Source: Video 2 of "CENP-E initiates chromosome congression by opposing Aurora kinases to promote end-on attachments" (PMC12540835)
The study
The authors vary the activity or amount of the kinetochore motor protein CENP-E (kinesin-7) in cultured human cells, film mitosis, and track kinetochores and centrosomes to ask what the motor does in bringing chromosomes to the spindle equator.

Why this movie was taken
It compares two conditions in non-transformed human RPE-1 cells stably expressing CENP-A-GFP (marks kinetochores) and centrin1-GFP (marks centrioles at the spindle poles). Left panel, "CENP-E control": cells treated with DMSO only. Right panel, "CENP-E reactivated": cells first held in the CENP-E inhibitor GSK-923295 (80 nM), which was then washed out. Both markers carry GFP; in the paper's matching images colour codes depth, not protein identity. Live lattice light-sheet microscopy, shown in the paper as maximum projections. The printed clock runs from 00:00 to 70:00, apparently min:s; what time zero marks in each panel is not stated for the movie. The right panel is blank in the last frame. Scale bar 5 µm.

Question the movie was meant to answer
Where are the kinetochores relative to the spindle poles and equator, and how do their positions change over time in each condition?

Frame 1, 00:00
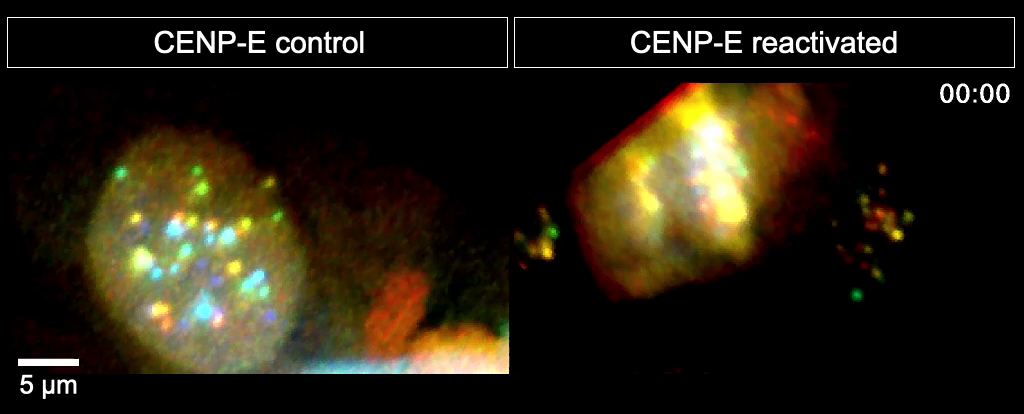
Human chromosomes carry CENP-A at their centromeres, where kinetochores assemble to bind spindle microtubules. Centrin1 marks the centrioles at the two poles. After nuclear envelope breakdown, kinetochores are normally caught by microtubules, often laterally first, and then move to the equator as they gain end-on attachments to opposite poles. CENP-E is a plus-end-directed kinetochore motor. From other work, blocking it leaves a subset of chromosomes near the poles while most still align. Washing out the inhibitor asks how such stranded kinetochores reach the equator once the motor is restored, compared with an unperturbed mitosis.

The two cells start at different stages. The control cell still appears to have an intact nucleus: diffuse GFP fills a smooth oval that ends sharply against the dimmer cytoplasm, and CENP-A spots are scattered through it with no plate. It is therefore probably in late G2 or prophase. Some spots near the nuclear rim could be centrioles, but the shared GFP tag prevents assignment.

The reactivated cell is probably already in mitosis, with a dense, plate-like band and a smaller group about 6 µm to one side, possibly polar chromosomes. Saturation hides individual kinetochores and poles. The outlying dot clusters, nearly 30 µm apart, probably belong to neighbouring cells.

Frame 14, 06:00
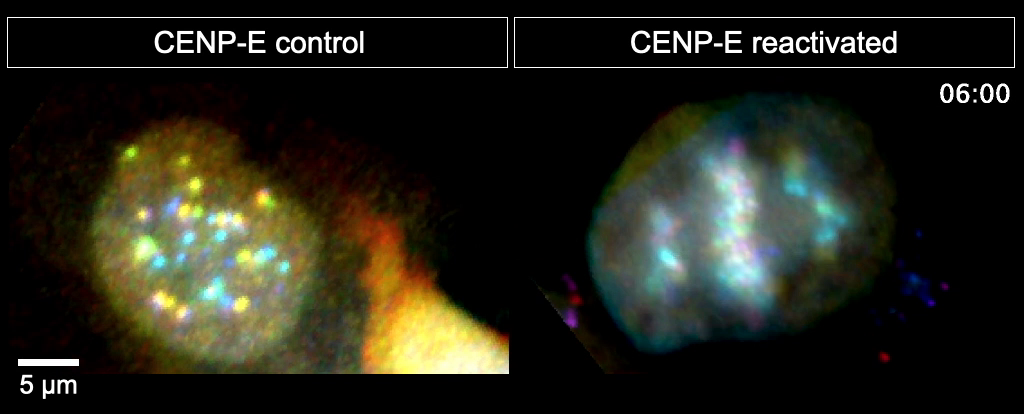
In the reactivated cell, most chromosomes hold a metaphase-like plate while two sets of kinetochores remain stranded, one on each side. The second set, about 7 µm from the plate, becomes clear by 02:00. It was probably hidden earlier by incomplete sampling of the cell, so its appearance should not be read as poleward movement. This strengthens the earlier reading of polar chromosomes, since blocking CENP-E typically leaves some near both poles. Neither set shows clear net progress toward the equator between 02:00 and 06:00. If washout has already occurred, the kinetochores may still be regaining motor activity or stable end-on attachments. Centrioles cannot be told apart from kinetochores in these clusters, so distance to the poles remains uncertain.

The control cell has not entered prometaphase: its nucleus still retains diffuse GFP and scattered kinetochores keep much the same arrangement. A notch in its upper edge deepens, possibly where microtubules and dynein pull on the prophase envelope. Until 04:00 a small spot sits in that notch, bordered by cytoplasm rather than nuclear haze on most sides, which makes it the best candidate so far for a centriole. A second spot at the rim lies about 2.8 µm away at first and 1.4 µm away by 04:00; by 06:00 their identities are no longer certain.

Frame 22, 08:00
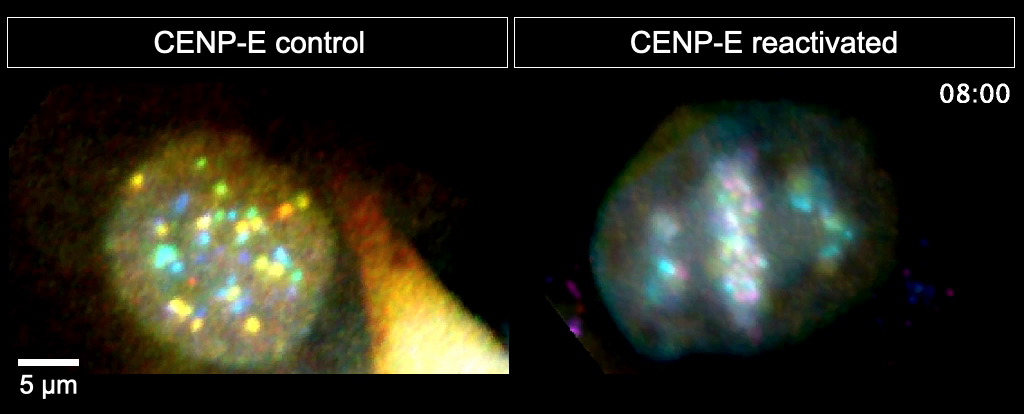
The reactivated cell still has not brought its stranded chromosomes to the equator. The left set remains about 5-6 µm from the plate's midline and the right set about 5.5-8 µm, with internal rearrangement but no clear inward shift. The aligned kinetochores now form a straighter, better-resolved column, as expected if bioriented chromosomes settle under balanced pulling from both poles. A small rotation of the spindle or less signal blur could look the same. Most chromosomes are thus holding a stable plate while the polar ones probably still lack end-on attachments to both poles.

The control cell remains before nuclear envelope breakdown, since diffuse GFP is still confined to the nucleus. The nucleus moves by about 2 µm and probably turns slightly, carrying most kinetochores with it, so this is not congression. Its notch is shallower, which weakens my suggestion of sustained pulling on the envelope. Two spots near the rim now lie about 1.6 µm apart; they could be separating centrosomes, but kinetochores in the turning nucleus are equally possible.

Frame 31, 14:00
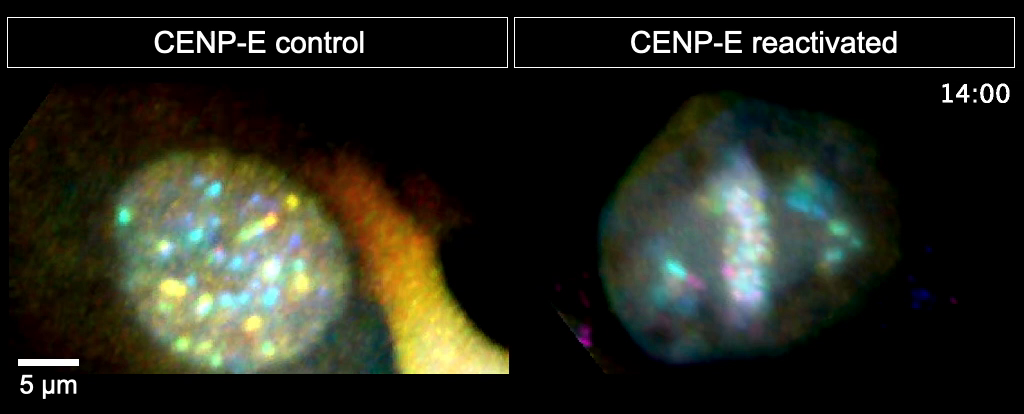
In the reactivated cell, one stranded chromosome has probably begun congressing. The upper kinetochore cluster in the set to the left of the plate stays about 5-5.7 µm from the plate's midline through 12:00. By 14:00 it is missing from that position, and a similar signal lies beside the plate, about 2.5 µm from its midline. If this is the same chromosome, it moved at least 1 µm/min after a long wait. That would fit delayed initiation followed by faster travel, as restored CENP-E and new end-on attachments might produce, though the two-minute sampling cannot separate them. The main lower cluster beside it stays about 5.7 µm out, but a small kinetochore on its equatorial side, at its own depth, has slipped inward from nearly 5 to about 4.2 µm. The innermost cluster on the opposite side has shortened its distance from about 5.5 to 4.7 µm, while the two nearest the right tip have not clearly moved. Polar chromosomes are therefore not released together. The established plate persists.

The control cell still confines diffuse GFP to its nucleus, so congression has not started. The nucleus becomes rounder, loses its notch and keeps turning, carrying scattered kinetochores with it. The rim pair, now about 2.3 µm apart, moves in the same sense, which weakens its interpretation as centrosomes.

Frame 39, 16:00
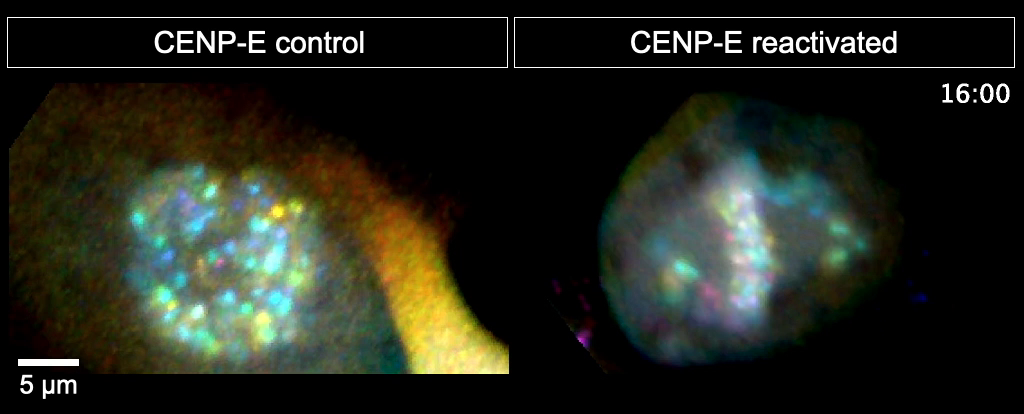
The control cell has now broken down its nuclear envelope and entered prometaphase. The soluble GFP held in the nucleus has spread into a slightly brighter cytoplasm, and the smooth nuclear boundary is gone. Its kinetochores occupy a slightly smaller area, about 14-15 µm across, and are sparser near the centre. This may be the start of the rosette that chromosomes form around a nascent spindle in HeLa cells (PMC5832872), or just compaction as the envelope collapses. Microtubules and cytoplasmic CENP-E can now reach the kinetochores, but there is no plate. Two bright spots persist near the edge, still unassignable as centrioles.

In the reactivated cell, chromosomes on both sides of the plate now move inward. To the right, the inner cluster was about 5 µm from the plate's midline and now stretches toward the plate's upper end, about 3 µm out, while the two kinetochores nearest the tip stay put. To the left, the chromosome that left first now merges with the plate's flank, the small kinetochore following it lower down has advanced from about 4.2 to 3.5 µm, and the main cluster shows a first shift, from 5.7 to 5.3 µm. Release is therefore staggered, and the movers do not all go at the same pace.

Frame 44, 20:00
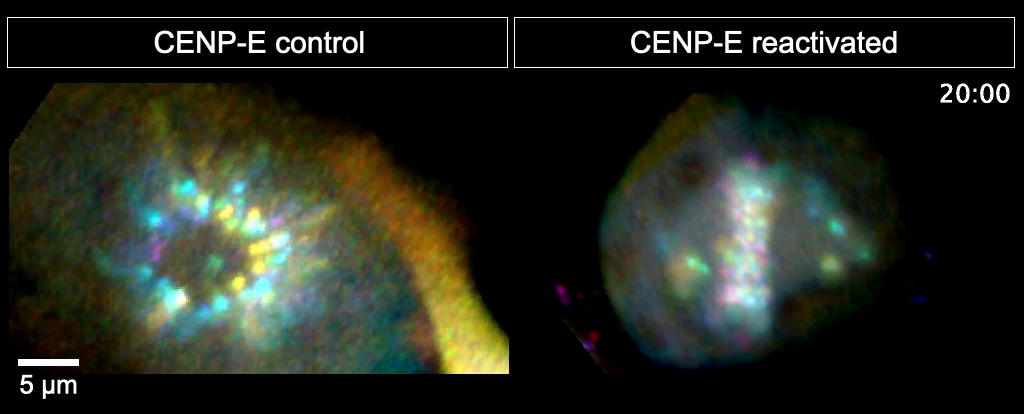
The control cell now arranges its chromosomes in a prometaphase ring, confirming the beginning suspected at 16:00. By 18:00 kinetochores have cleared most of the central region, and by 20:00 they line a tighter ring about 11 µm across. Faint streaks radiate outward from them, probably chromosome arms carrying a little CENP-A-GFP. Kinetochores facing inward with arms outside fit a nascent spindle whose surface is covered by chromosomes, largely through lateral attachments, as described for the rosette of HeLa cells (PMC5832872). We are probably looking roughly along the spindle axis, so ring contraction cannot be equated with movement from pole to equator. Two spots lie inside the ring at 18:00, at clearly different depths, and only one remains there by 20:00; either could be a centriole or a kinetochore.

In the reactivated cell, the small kinetochore that had been advancing from the lower left, about 2.2 µm out at 18:00 with its arm trailing, merges with the plate by 20:00, having covered its path at only about 0.5 µm/min. The stretched signal on the right also largely joins the upper plate. The main left cluster creeps from about 5.3 to 4.1 µm, whereas the two kinetochores nearest the right tip stay more than 7 µm out. Release is still staggered, and pace differs between chromosomes.

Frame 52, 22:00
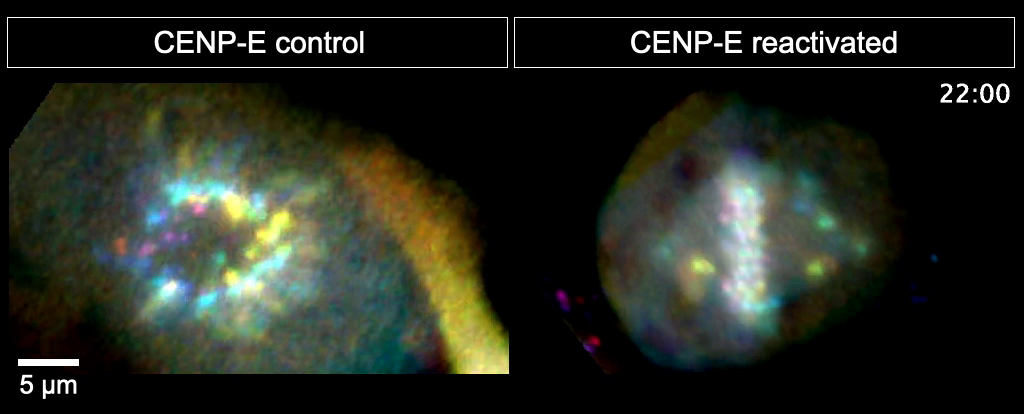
The control cell is still in prometaphase, with its kinetochores redistributing around the nascent spindle rather than forming a plate. The ring loses its near-circular outline and becomes an irregular oval, as spots now lie outside its left rim and two lie inside it. Neighbouring kinetochores also join into more continuous arcs. The outermost left spot is isolated and has a depth code unlike its neighbours but like that of the spot inside the ring at 18:00, so it may be a centrosome coming into view beside the ring rather than a kinetochore. The depth coding changes most on that side, which would fit a spindle tilting away from the viewing axis. Some kinetochores may instead be sliding along microtubules. With at best one pole suspected, none of this can be called congression.

In the reactivated cell, the two kinetochore clusters nearest the right tip shift inward by about 0.5 and 1 µm, their first clear movement, while the outermost spot barely moves. One interval alone cannot exclude oscillation or slight spindle rotation. The main left cluster is no longer simply stranded: it continues its slow approach, from about 4.1 to 3.6 µm, some 2 µm nearer than at 14:00 and also farther from its own side's pole region. The plate looks narrower and straighter, as expected if recent arrivals are settling into bioriented positions.

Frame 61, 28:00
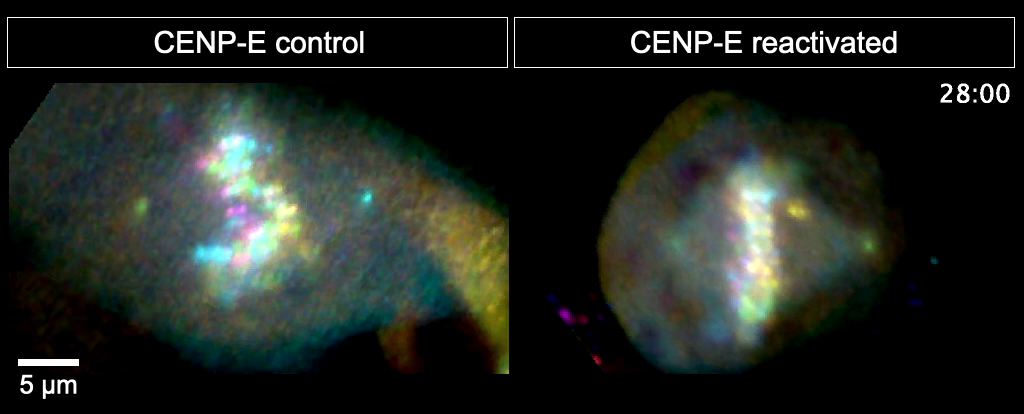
The control cell has turned its prometaphase ring into a forming plate. Two isolated spots flank its chromosomes from 24:00, staying about 18-19 µm apart in projection, and are most likely the centrosomes; the left one continues the isolated spot I suspected at 22:00. At 24:00 the two lie at widely different depth codes, and by 28:00 these have largely converged. Over the same four minutes the open ring collapses into a crooked band roughly midway between them, with no obvious kinetochores left beside either pole. The spindle is therefore probably swinging into the imaging plane and turning the ring edge-on. Congression as kinetochores biorient probably contributes, but its share cannot be read from the projection. The spot surviving inside the ring was more likely a kinetochore.

In the reactivated cell, congression gathers speed. The left cluster, about 3.6 µm out at 22:00, joins the plate by 26:00 at roughly 0.5 µm/min or more. The lower right one goes from about 6 to 2 µm in the same time, peaking near 1.2 µm/min. The upper right cluster follows, from about 6.8 to 5.5 µm by 26:00 and then to 3.5 µm by 28:00. Slow starts giving way to a faster last stretch fit chromosomes gaining attachments that can pull them to the equator. The outermost right spot stays at the spindle's tapered tip, so it is probably a centriole, not the stranded kinetochore I suggested.

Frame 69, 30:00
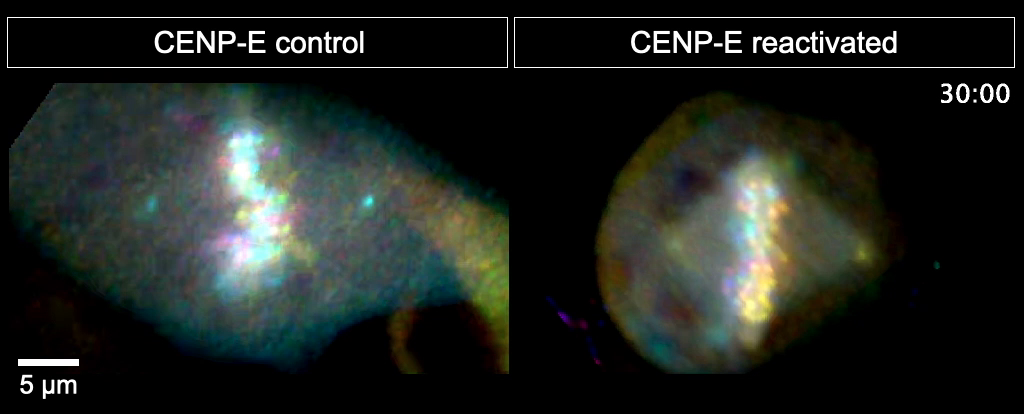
The reactivated cell has now apparently brought its last visible stranded chromosome to the equator. The upper right kinetochore cluster, about 3.5 µm from the plate's midline at 28:00, is gone from the half-spindle, and kinetochores now lie along that flank of the plate, about 2 µm out. If these are the same chromosome, it covered roughly 1.5 µm in two minutes after about 2 µm in the previous two. It had begun far more slowly, creeping inward at about 0.3 µm/min from 18:00. The arrivals have thus differed in pace as well as in starting time, from about 0.3 to more than 1 µm/min, and several sped up near the end. A long wait at the pole explains much of the delay, but slow initial travel does too, so the two effects of losing CENP-E cannot be separated here. Faint spots at the two tapered spindle tips, about 15-16 µm apart, probably mark the centrioles.

The control cell tightens its forming plate. Kinetochores jutting toward the left pole are drawn about 2 µm into the band, which still has a kink. The poles stay about 18 µm apart and now share a similar depth code, so the spindle has probably finished swinging into the imaging plane; part of the apparent narrowing may therefore be rotation. Neither cell has entered anaphase.

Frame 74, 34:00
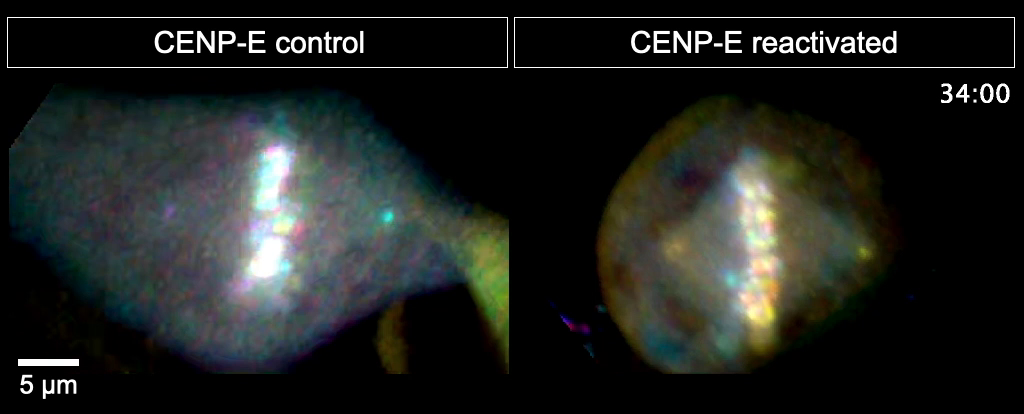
The control cell has completed its metaphase plate, about 18-20 minutes after nuclear envelope breakdown. Its kinked band of kinetochores straightens by 32:00, and by 34:00 the stragglers flanking it are drawn in, narrowing it from about 5 to 4 µm, midway between the poles. This fits biorienting chromosomes being centred by balanced forces. The poles stay about 18 µm apart but no longer share a depth code, so the spindle has probably tilted again; tilt should broaden a projected plate, which makes true alignment the better explanation here than the rotation I allowed for at 30:00. The whole spindle also drifts by about 1.5 µm, plate and poles together, so that shift is not congression.

The reactivated cell keeps its resolved kinetochores at the equator, with no stranded set reappearing. One bright spot lies about 2 µm off the midline, possibly an oscillating kinetochore. A dim, diffuse patch stays 2-3 µm out beside the plate's upper end; it is probably chromosome arms, though a poorly resolved chromosome cannot be excluded. Neither cell has separated its sister kinetochores; the spindle checkpoint may still be holding anaphase back, but nothing here reports its activity.

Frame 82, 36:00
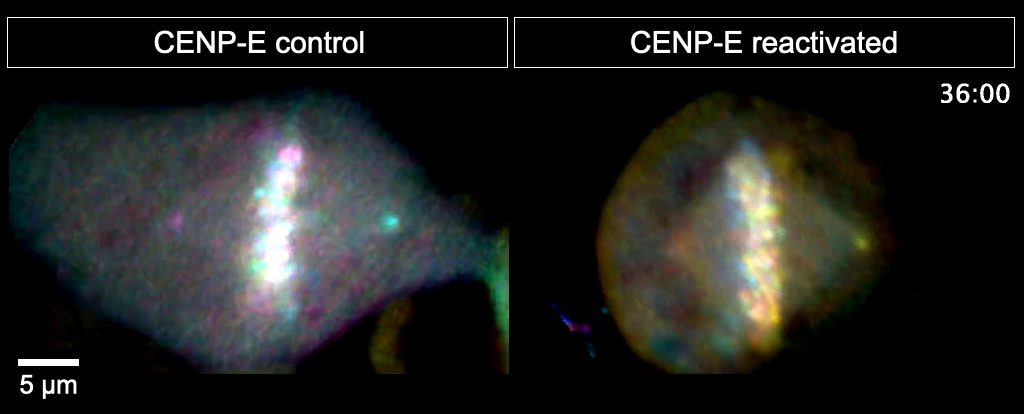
Both cells hold their chromosomes at metaphase, and neither shows clear sister separation. The control plate becomes more even as the gap and side bulge in its middle disappear, leaving a nearly continuous, slightly slanted column of kinetochores. The plate shifts by about 0.5 µm together with both centrosomes, which remain about 18 µm apart, so the spindle is probably drifting as a unit while the last kinetochores settle between balanced pulling forces.

In the reactivated cell, the off-midline spot seen at 34:00 is no longer separate and has probably rejoined the plate, consistent with the oscillation I suggested. Its plate looks slightly broader and less resolved, with different depth codes on its two flanks, while the left polar spot dims. A small spindle tilt explains these changes together better than early anaphase does, since no gap opens between two sets of kinetochores. No polar group reappears, so alignment is being maintained after CENP-E reactivation.

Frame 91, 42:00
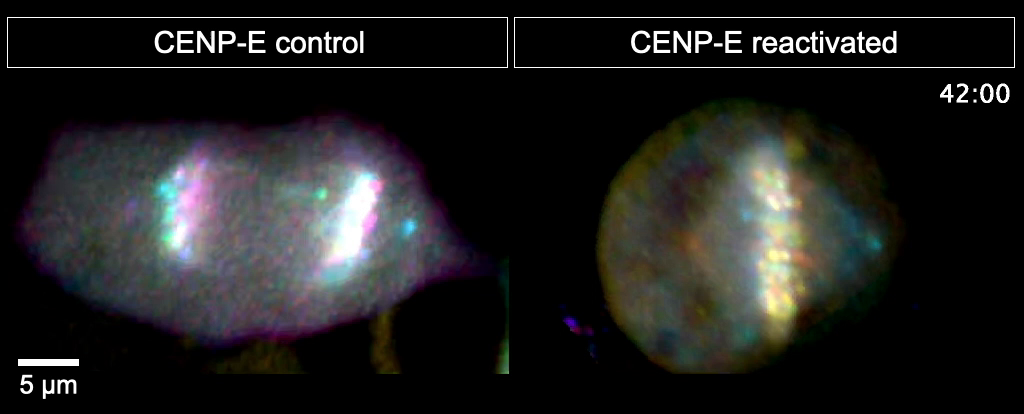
The control cell has entered anaphase, roughly 24 minutes after nuclear envelope breakdown. Its plate is intact at 38:00, but by 40:00 two kinetochore arcs lie about 7 µm apart, and by 42:00 about 14 µm. Separase has presumably cut cohesin after the checkpoint was satisfied, freeing sisters everywhere along the plate within one interval. Kinetochore-to-pole distance falls from about 8 to 6 µm by 40:00 and to 4-5 µm by 42:00, so kinetochore fibres are shortening. The poles, about 17 µm apart at 38:00, reach about 19 µm by 40:00 and nearly 23 µm by 42:00, if the faint left spot is still the centriole. Spindle elongation thus accompanies fibre shortening from the start and contributes most after 40:00.

One kinetochore lags between the arcs at 40:00 and trails the right set by about 3 µm at 42:00. It could carry a merotelic attachment, but is apparently being pulled poleward.

The reactivated cell remains in metaphase, at least 12 minutes after its last visible arrival; plate and right pole drift together by about 1 µm.

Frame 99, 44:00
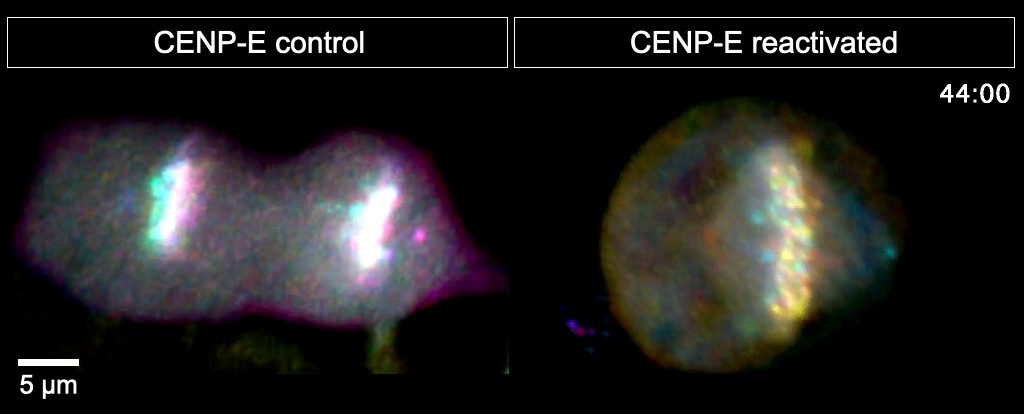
The control cell has begun cytokinesis while still finishing anaphase. A furrow indents its surface midway between the separating kinetochore sets, more deeply on one side, narrowing the cell's equator from about 17 to 12 µm. In animal cells, signals from the spindle midzone activate RhoA and a contractile actomyosin ring there, which probably drives this ingression. The two sets are now about 17 µm apart, up from 14 µm, so separation has slowed to less than half its earlier rate. The right set closes to about 3.5 µm from its centriole, so fibre shortening continues.

The lagging kinetochore has nearly rejoined the right set, still trailing a faint streak, probably its arms. Any merotelic attachment was therefore not strong enough to strand it.

The reactivated cell stays in metaphase, with no gap between sister sets. Its plate and right pole shift together by about another 1 µm towards the near cortex while the cell outline barely moves, so the spindle is moving within the cell, perhaps pulled by cortical dynein.

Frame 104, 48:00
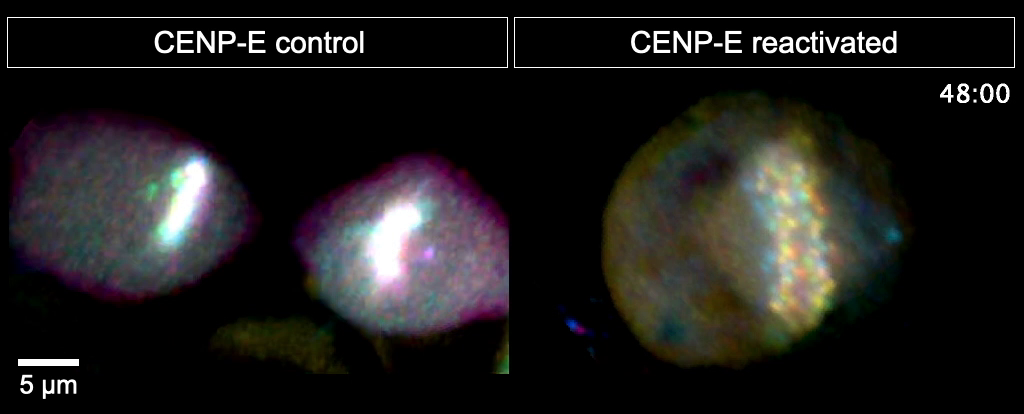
The control cell has all but finished cytokinesis, while its chromosomes have stopped moving apart. The furrow closes from about 12 µm to a neck of roughly 3-4 µm by 46:00, probably through actomyosin ring constriction, and by 48:00 two rounded daughters show no visible connection. Abscission usually takes much longer in other RPE-1 work, so a thin midbody bridge probably persists, too dim to see. Kinetochore sets stay about 17 µm apart, so spindle elongation has ended and the cell is in telophase. The right set draws slightly closer to its centriole, to about 3 µm, and curves around it; the former laggard can no longer be distinguished from that set.

In the reactivated cell, kinetochores spread by 48:00 from a narrow column into a broader band, about 6 rather than 4 µm wide, partly resolving into two columns. This could be the first sister separation, but no clean gap divides them, and the right pole and depth codes also shift, so spindle tilt could explain it. Anaphase remains unproven.

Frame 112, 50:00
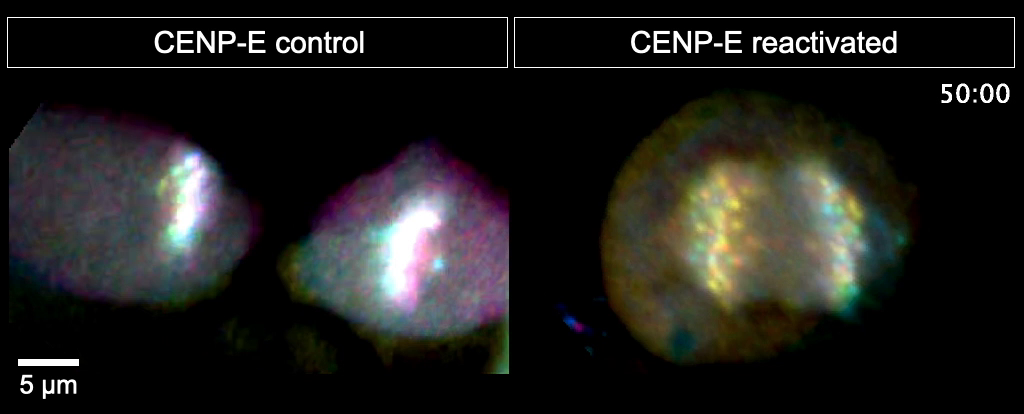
The reactivated cell has entered anaphase with every visible kinetochore leaving the equator. Its broadened plate has become two opposed kinetochore sets about 10 µm apart, with a cleared midzone between them. The control gained about 7 µm per two minutes, so the two-column band at 48:00 was more likely early sister separation than the tilt I allowed for. The right set closes to about 4.5 µm from its pole while that pole barely moves, so shortening kinetochore fibres probably drive this half. The left set travels farther, about 6 µm against 4 µm, shifting the midpoint toward the cell centre; the off-centre spindle is probably recentring. A few kinetochores trail the left set slightly, but none is stranded midway. The formerly polar chromosomes therefore seem able to segregate, about 18 minutes after the last visible arrival.

The control daughters remain in telophase, their kinetochore sets about 18 µm apart. The right daughter extends its cortex toward its sister, probably at the midbody side or as early respreading.

